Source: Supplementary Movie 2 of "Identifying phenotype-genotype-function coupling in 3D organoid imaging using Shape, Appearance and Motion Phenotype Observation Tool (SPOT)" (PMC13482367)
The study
The authors develop software that detects, outlines and tracks organoids in live-cell videos, measures their shape, appearance and motion, and compares genotypes and treatments over time.

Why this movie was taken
It tests the method on mouse small intestinal organoids, label-free. Top left, wild type (p53+/+); top right, p53-/-; bottom left, wild type + V/C; bottom right, p53-/- + V/C. V is valproic acid (1 mM, histone deacetylase inhibitor); C is CHIR99021 (3 µM, inhibits GSK-3β, which restrains WNT signalling). Phase contrast, 10x objective; each frame is a 2D projection of 11 planes 100 µm apart, one every 15 min for about 5 days. The clock is in hours. The video is shown first as registered input, then with bounding boxes and tracks, then with final outlines. Coloured boxes, outlines and dots are software overlays, not fluorescence; a white dot marks an organoid's current centroid. Scale bar length not stated.

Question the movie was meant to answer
How do size, shape, appearance and movement of the organoids change over time in each condition, and how well do the software outlines follow them?

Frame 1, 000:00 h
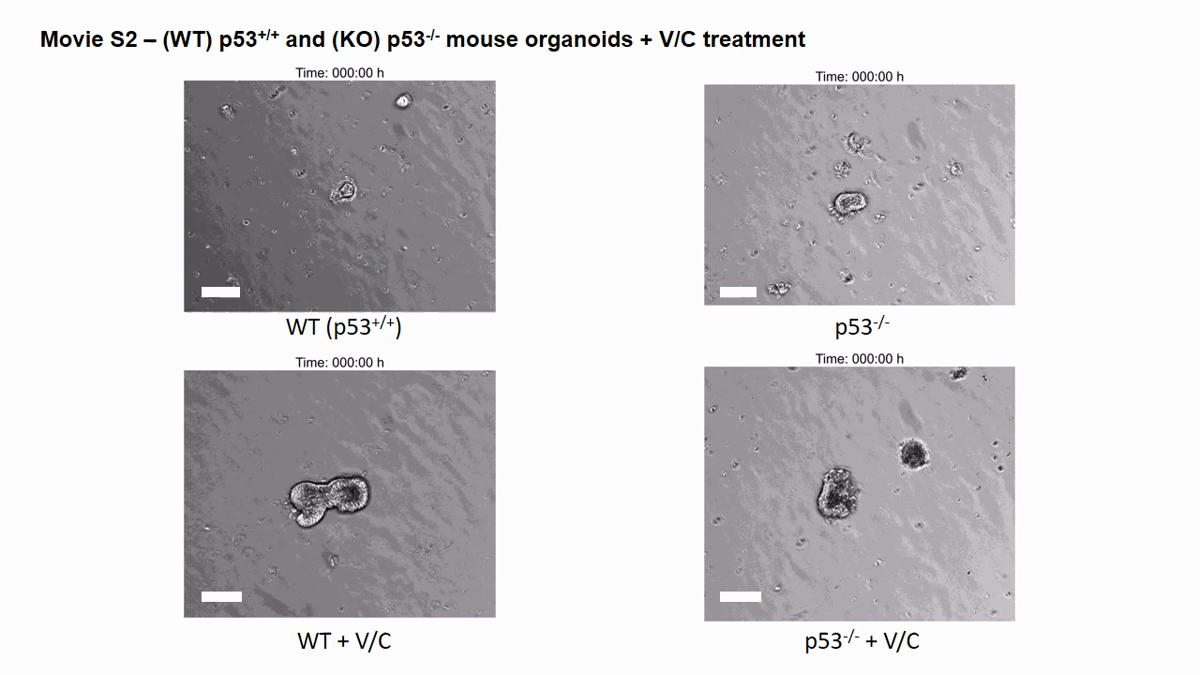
Each organoid is a small piece of intestinal lining growing in culture: a closed, single-layered epithelium whose apical side normally faces a fluid-filled lumen. In mouse gut organoids generally, Lgr5+ stem cells sit in crypt-like buds beside Paneth cells, which supply WNT and Notch signals. Their progeny divide, differentiate as they leave the bud, and are finally shed into the lumen, where dead cells pile up. CHIR99021 stabilises β-catenin by blocking GSK-3β, and in earlier work the pairing with valproate favoured Lgr5+ self-renewal over differentiation. p53 normally halts or kills stressed and damaged cells, so its loss may let more of them persist. The experiment asks how these two perturbations, alone and together, alter growth, budding and movement.

At time zero the untreated organoids of both genotypes are small, compact bodies among scattered fragments, probably cells and debris from passaging. The wild-type V/C organoid is already large and lobed, its thick, smooth epithelium enclosing darker centres. The p53-/- V/C field holds a ragged, dense organoid and a rounder one, their dark interiors probably packed with cells or shed debris. Because starting sizes differ, and how long V/C has acted is not stated, each organoid is best judged against its own start.

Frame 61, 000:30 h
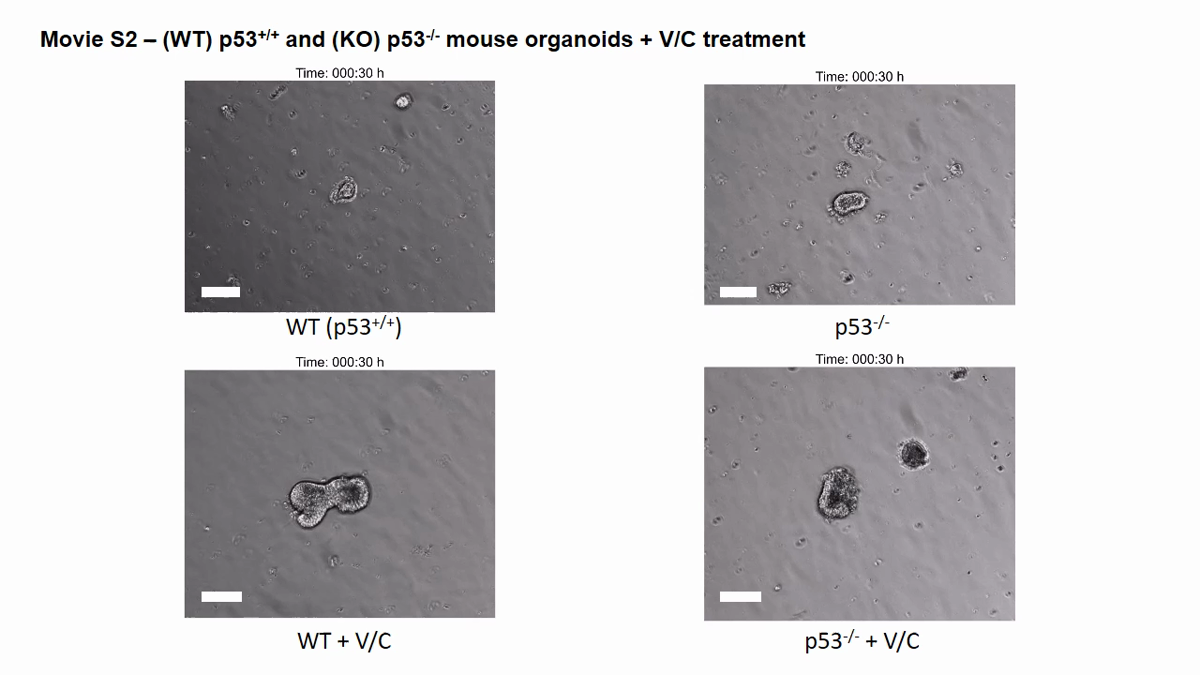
Over this half hour the organoids hold their form, as expected for tissue whose growth depends on cell division: cycles in mouse intestinal crypts generally last half a day or more, so few cells would have divided. The untreated wild-type organoid and its lobed V/C counterpart keep essentially the same outlines. The untreated p53-/- organoid looks very slightly longer, with loose cells or debris still clinging to one side, and the grain inside the ragged p53-/- V/C organoid has shifted a little. Changes this small could reflect cells adjusting their actomyosin tension, shed material settling in the lumen, or just a small change in focus, so they do not yet count as growth.

The surrounding fragments also stay nearly in place, which suggests the gel is holding them. No genotype or drug effect can be read yet. The size differences between conditions were there at the start, rather than arising during this interval.

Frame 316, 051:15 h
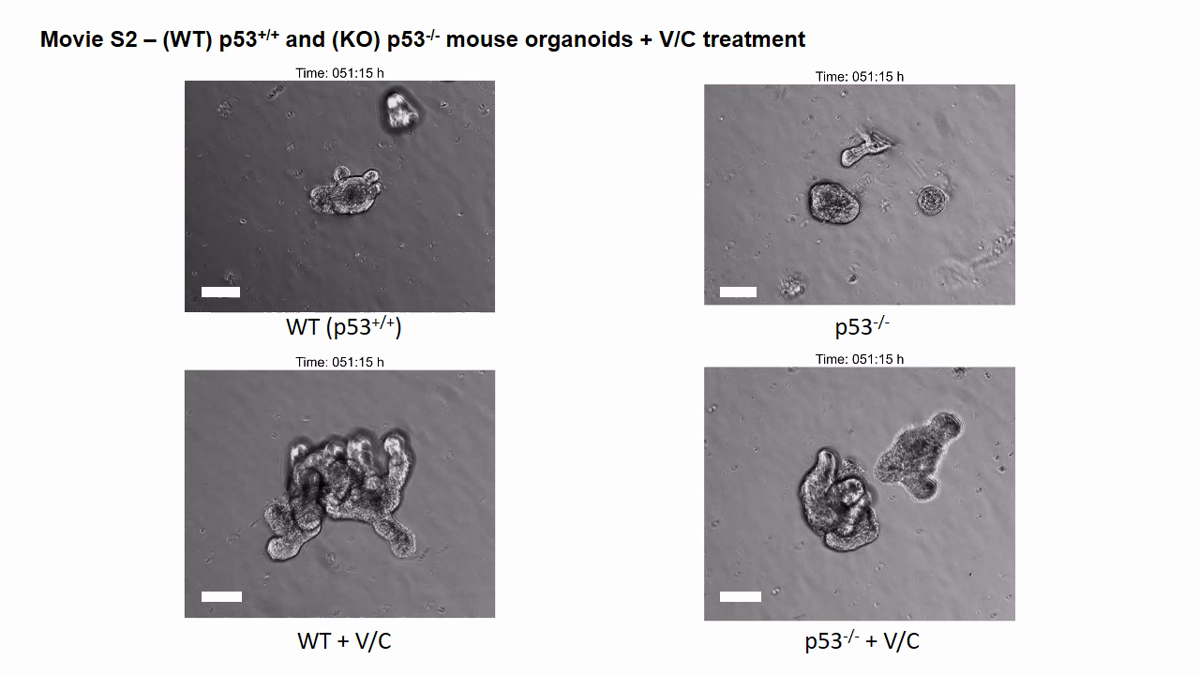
Over two days the epithelium grows in all four conditions, and V/C-treated organoids of both genotypes form the longest buds. The wild-type V/C organoid extends existing lobes by about 17 h, then adds many finger-like, crypt-like arms. The ragged p53-/- V/C organoid first regains a smooth edge, then curls into long arms; its round neighbour becomes angular after about 26 h and grows knobbed buds. Stabilised β-catenin probably keeps more cells dividing at bud tips, and this response evidently does not require p53.

Untreated wild type swells as a rounded body and pushes out a first bud by about 34 h. It then collapses, its projected area falling by about a quarter between 37:45 and 38:30 h and mostly recovering within three hours, as expected if luminal fluid escaped and the epithelium resealed. More short buds follow; in other mouse gut organoids lumen shrinkage is needed for budding (PMC11999871), so this loss may have helped. The untreated p53-/- organoid passes through a two-lobed shape but stays plump and unbudded. A small fragment beside it opens into a thin-walled cyst from about 25 h, then collapses into a small folded body at about 44-46 h. One organoid cannot show whether p53 loss, starting size or delay explains the late budding.

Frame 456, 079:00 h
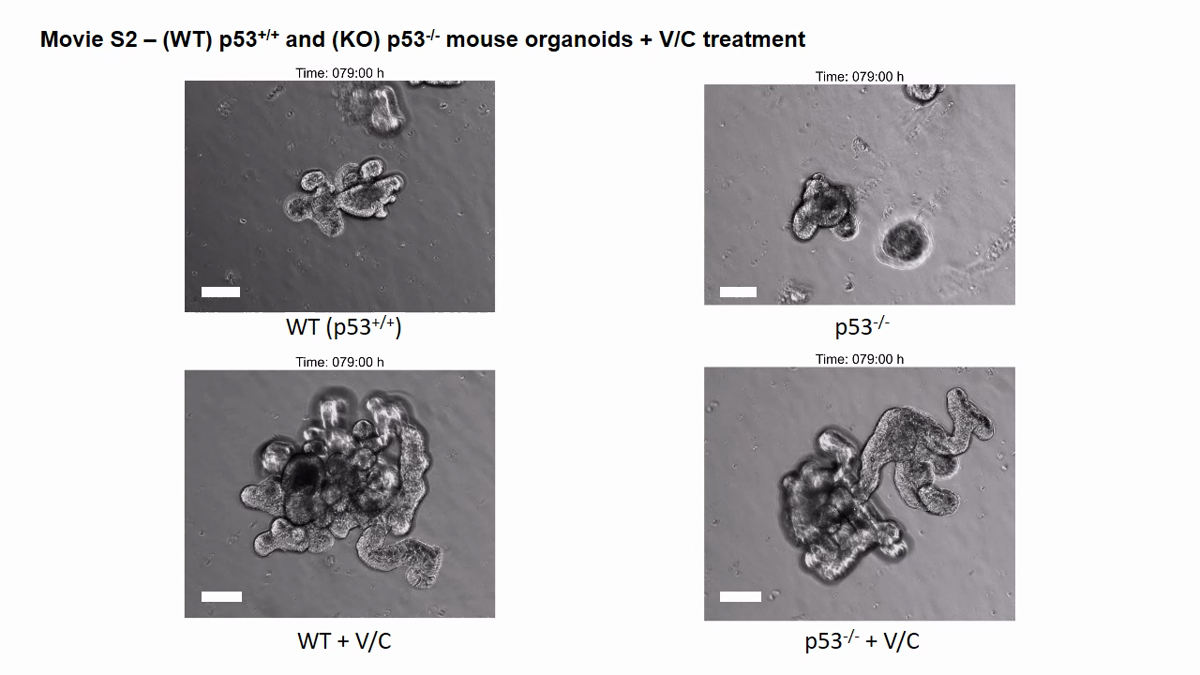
Untreated p53-/- tissue now buds as well: the plump organoid forms bumps by about 64 h and distinct short buds by 79 h around a dark centre, so its budding was delayed rather than blocked. A nearby small p53-/- sphere keeps swelling without budding, fastest at about 56-64 h, then darkens inside, probably by filling with shed cells, though defocus may contribute. The main wild-type organoid's buds enlarge and separate from the central body, while the second, bright wild-type body probably ruptures: from about 70 h a granular cloud with no smooth border spills from one side and spreads, and the remaining body is smaller by 79 h. Luminal overfilling could cause this without any drug.

V/C-treated organoids still expand most. The angular p53-/- organoid meets its neighbour by about 60 h and stretches into a branched tube; its far bud broadens, then forks by 69 h, resembling crypt fission, in which a stem-cell niche splits in two. Contact alone does not show that the epithelia have fused. Wild-type V/C arms lengthen and crowd together over a darkening core, probably from trapped dead cells plus overlapping tissue. Sustained WNT signalling could drive this branching, but proliferation is not measured here.

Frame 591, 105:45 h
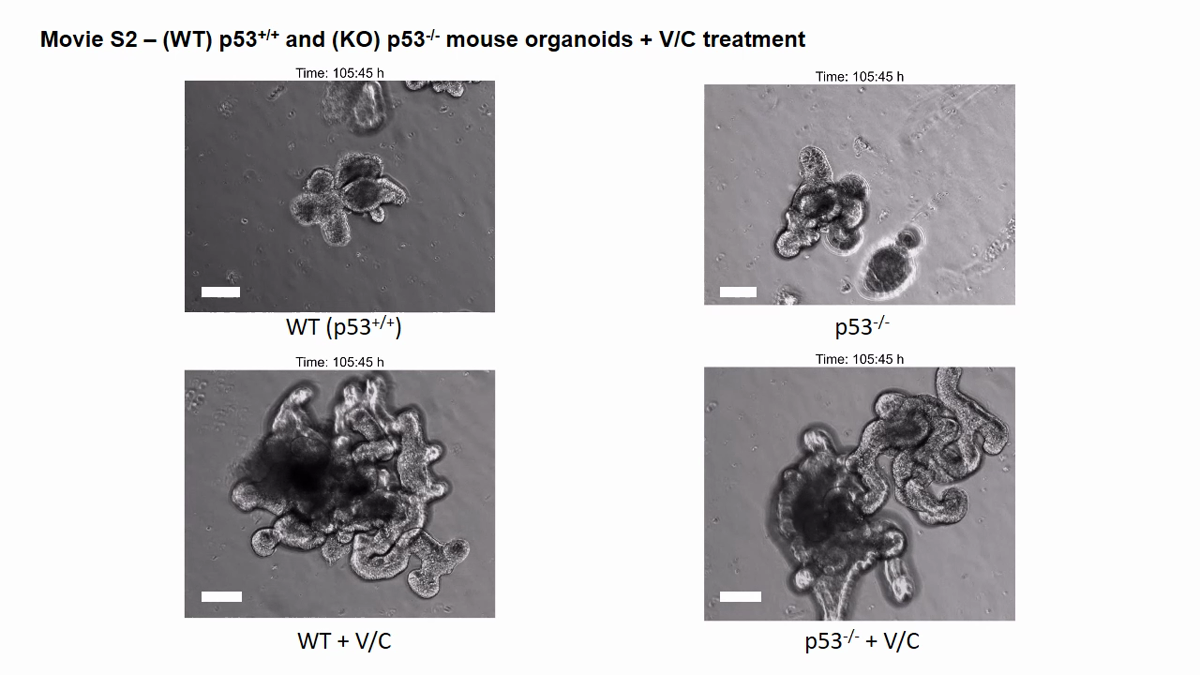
V/C-treated organoids keep adding epithelium at their arms while their centres fill and probably deteriorate. In the p53-/- pair, the forked end lengthens, neighbouring arms coil into loops, and other arms grow out of the field from about 96 h, so measured area will underestimate growth. The ragged organoid's core becomes densely dark by about 96 h. The wild-type core also darkens, and from about 97-101 h its epithelium fails on one side: two short lobes there lose their outlines, dark grainy material bulges past the edge, and loose round bodies, probably shed cells, appear in the gel nearby. This is probably a breach of the core, while an outlying arm splits into rounded knobs and keeps crisp walls. Shed dead cells, overlapping tissue and poor nutrient supply could all contribute to darkening. As both genotypes darken, p53 is evidently not required.

Untreated p53-/- buds lengthen and multiply, enlarging the organoid's outline by roughly 70%, whereas untreated wild type peaks at about 98 h, only some 10% larger, then starts to shrink as its body and one upper bud darken. The p53-/- sphere does bud after all: it becomes lemon-shaped by about 84 h, then pushes one bud from its tip by 87 h, which rounds up with a dark centre. This probably reflects a single late-forming stem-cell niche.

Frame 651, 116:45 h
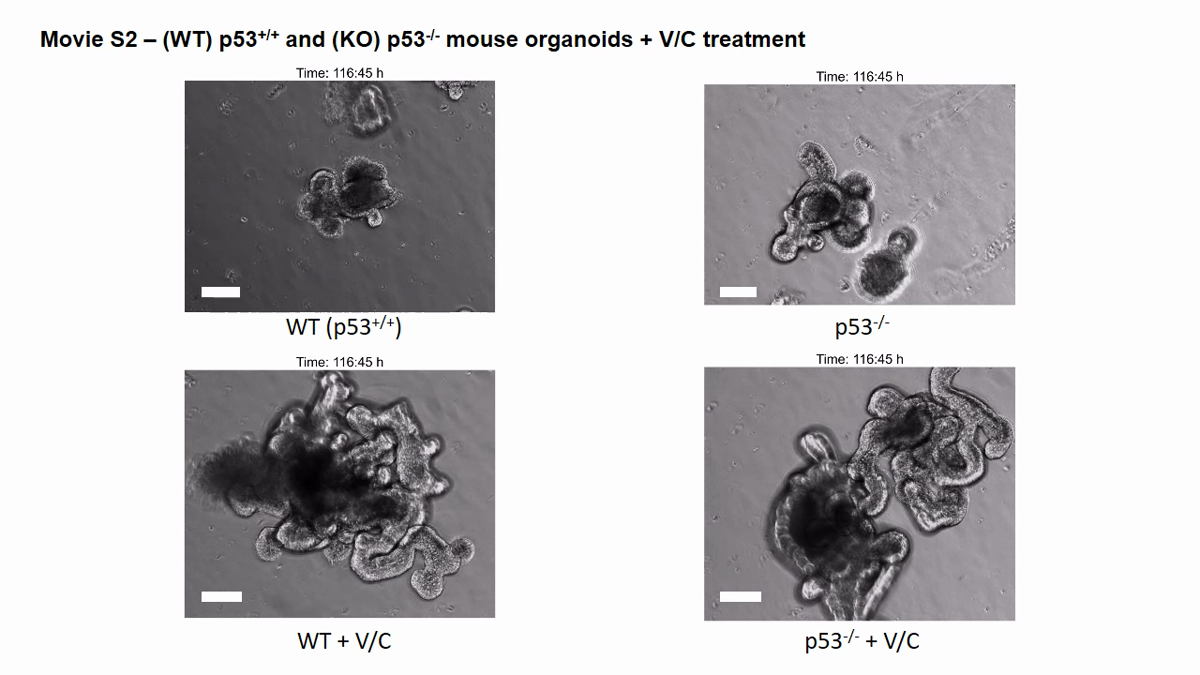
The wild-type V/C organoid is spilling the dead cells packed in its core. Dark, grainy material, already beyond the fuzzy side, creeps outward as a widening plume with no smooth epithelial border, then spreads fastest after about 114 h. Continued escape of this material makes rupture more likely than simple darkening. The upper arm beside the breach is drawn inward, as expected if the lumen lost pressure, though epithelial contraction could add to this. The far arms keep crisp walls, so damage is local.

In the p53-/- V/C pair, the cores stay dark but enclosed. One lower arm of the ragged organoid swings away from the touching neighbour, toward that organoid's other lower arm, perhaps pulled by tension or pushed by growth. One organoid per genotype cannot show that p53 loss protects against rupture.

Untreated wild type shrinks, its buds shorten and its edge roughens, suggesting that cell loss now exceeds division. The p53-/- budded organoid still grows, its outline expanding by about a tenth. The former sphere's body rounds up, its pale tip shortening while its dark core broadens slightly, and its attached bud widens.

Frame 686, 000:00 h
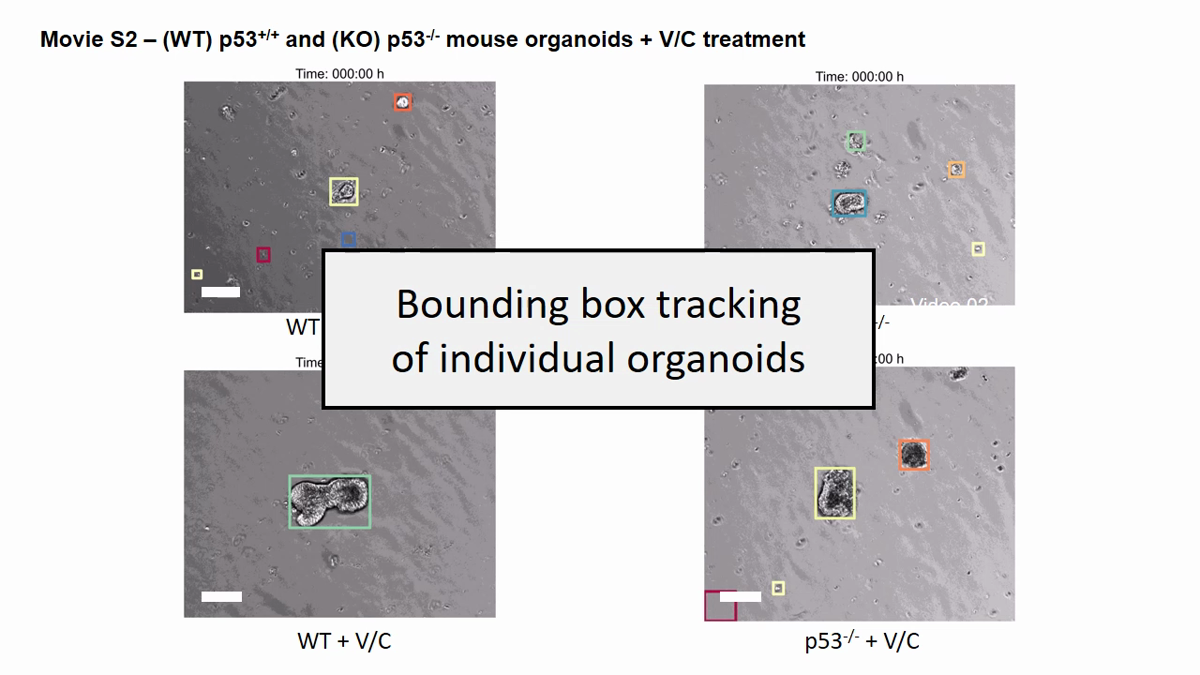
The organoids have not reverted to small bodies: the clock restarts at 000:00 h and the same five days replay with tracking boxes, so the reset is not a biological change. Seen directly against the endpoint, even untreated wild type, despite its late shrinkage, ends larger than the compact body it began as, while both V/C-treated cultures grew from compact or simply lobed epithelia into branched masses.

The software gives the two p53-/- V/C organoids separate identities, which matters because their later contact could make two epithelia look like one. It also boxes several small fragments and a nearly empty corner, so not every track represents living, growing epithelium. Survival and growth along each track should help separate viable fragments from debris. As arms elongate, boxes will increasingly enclose empty gel between them, and one-sided budding could shift an organoid's centre without true migration.

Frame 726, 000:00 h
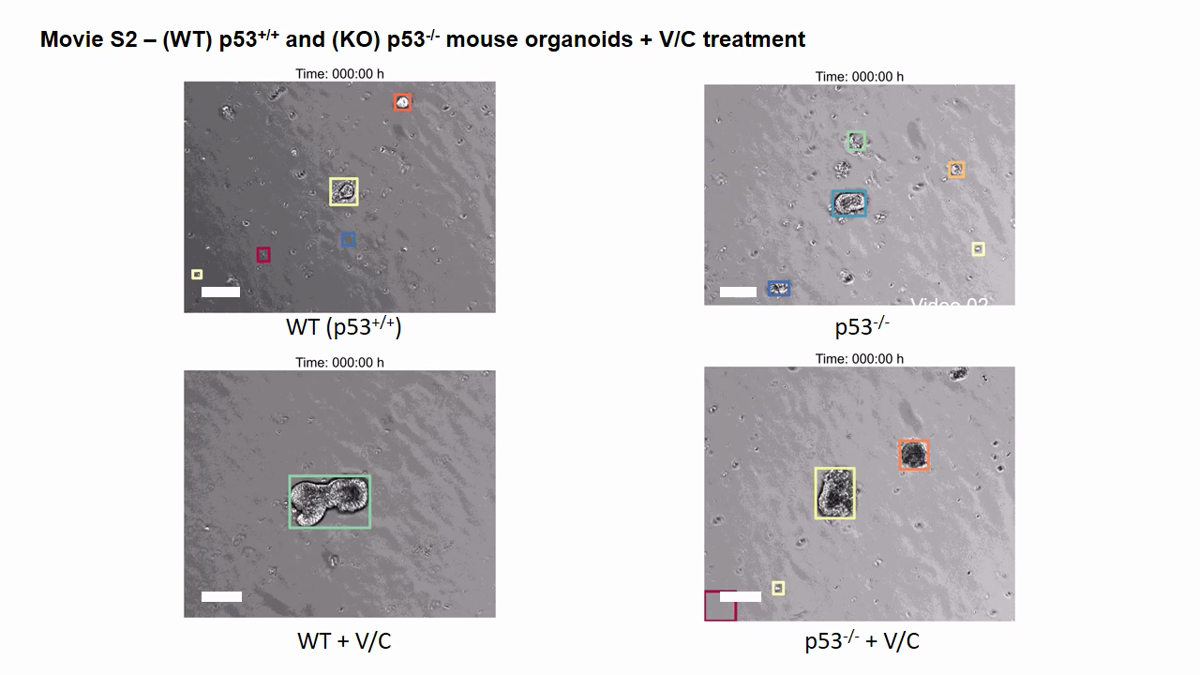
The organoids have not changed: the clock still reads 000:00 h, and every epithelium keeps the same form and place as in the last frame, so there is no growth or movement to interpret.

The unobstructed view does show one more tracked body in the untreated p53-/- field, an irregular clump of cells or debris near the lower edge. That field therefore starts with one clearly organised organoid and several small bodies whose viability cannot be judged from a single moment. A small living fragment could still reseal and grow if it kept stem cells or cells able to revert to them, whereas dead material should only drift or break down. One untracked clump lies between the main p53-/- organoid and a boxed neighbour, so the tracks may also miss some potentially living tissue.

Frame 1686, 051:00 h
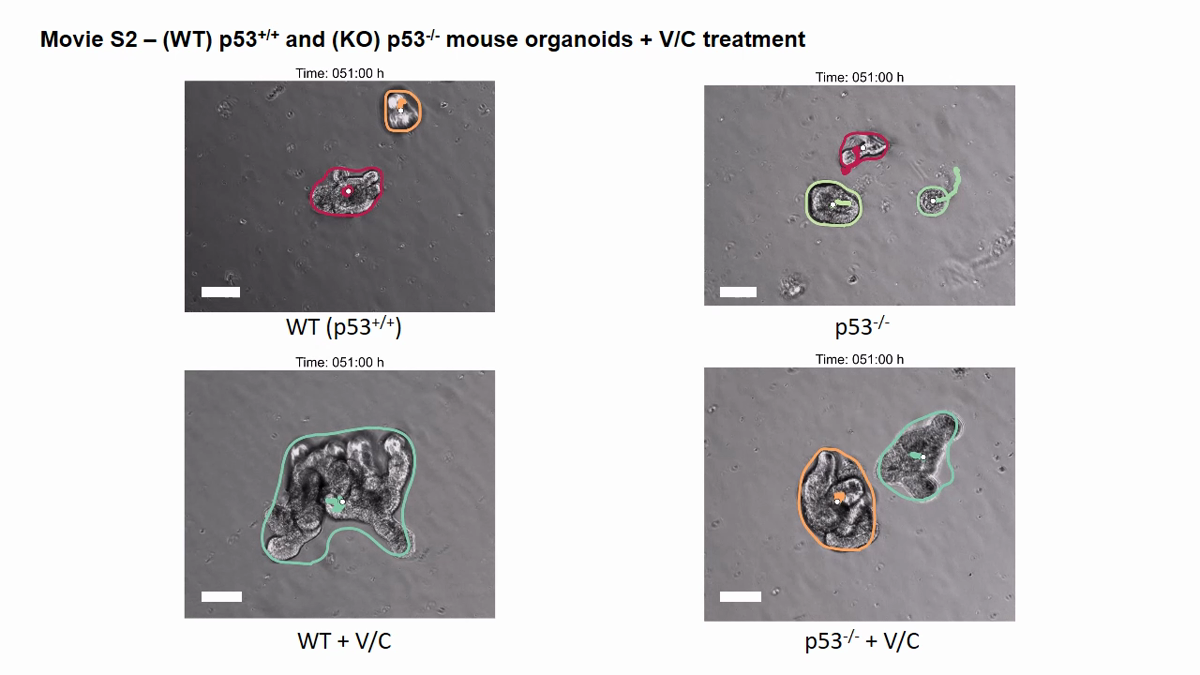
Organoid growth so far is mostly expansion in place. Boxes first follow the whole five days, then outlines restart from zero. The V/C-treated epithelia of both genotypes are heavily folded or budded by 51 h, yet their centroid tracks stay short, so most of the change is added, reshaped tissue rather than migration. Their outlines span gel between arms, so enclosed area will overstate tissue.

Small untreated p53-/- bodies do move. The sphere begins travelling as it enlarges, from about 30 h, and by 51 h has shifted by more than its starting width, which has roughly doubled. A compact bright body enters the field at about 15 h, changes shape and turns, leaves a granular trail, and exits at about 39 h; it may be a motile fragment, though its identity is unknown. The trail stays put, so the gel is not flowing as a whole. The clump between the main organoid and a boxed neighbour is outlined by about 7 h, rounds into a cyst that swells over the neighbour's debris, then collapses at about 44-46 h and draws out into a folded, pointed body. This living behaviour makes swelling of one fragment more likely than fusion of two organoids. The lower clump stays loose, as dead material would. Untreated wild type has a second, bright, lumpy body that also grows.

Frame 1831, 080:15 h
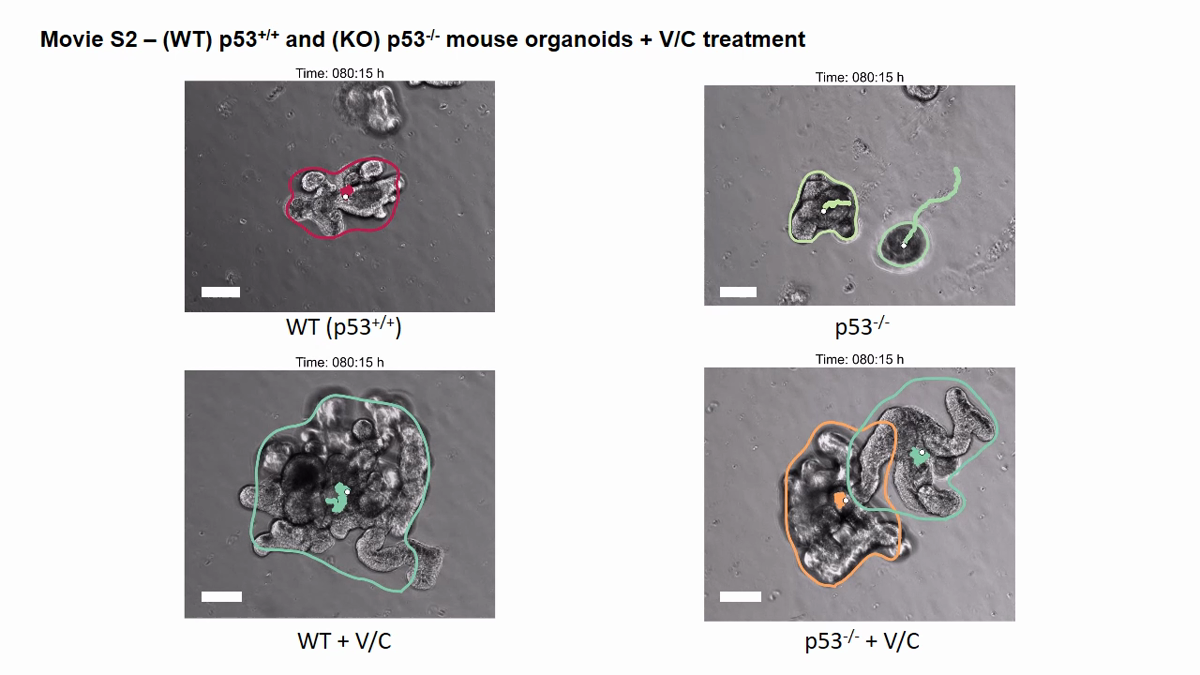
V/C-treated epithelium is resolving from broad bodies into separate tubes. In the p53-/- pair, the angular organoid stays wide until about 60 h, then clefts deepen so that by 70 h distinct arms surround open gel, probably through continued division plus actomyosin-driven folding. The arm touching its neighbour keeps its own wall and rounded blind end, which argues against fusion there. The overlapping outlines nevertheless assign some tissue to both organoids, while wild-type V/C arms project beyond theirs.

The untreated p53-/- sphere swells while its path bends past the main organoid, weakening any idea of attraction. An older trail in the same gel hardly shifts, so bulk gel flow cannot explain the journey; rotation or traction remain possible, and chicken gut organoids do rotate and migrate through gel (PMC6514079). The folded p53-/- body elongates into a smooth-edged, club-like form, so it is probably living epithelium; it loses its track by about 65 h while moving out of the field. The second wild-type body loses its outline by about 60 h but remains visible and enlarges, then from about 70 h releases a granular cloud, probably by rupturing, and shrinks. Its lost outline preceded the damage, so a lost track does not itself mean death.

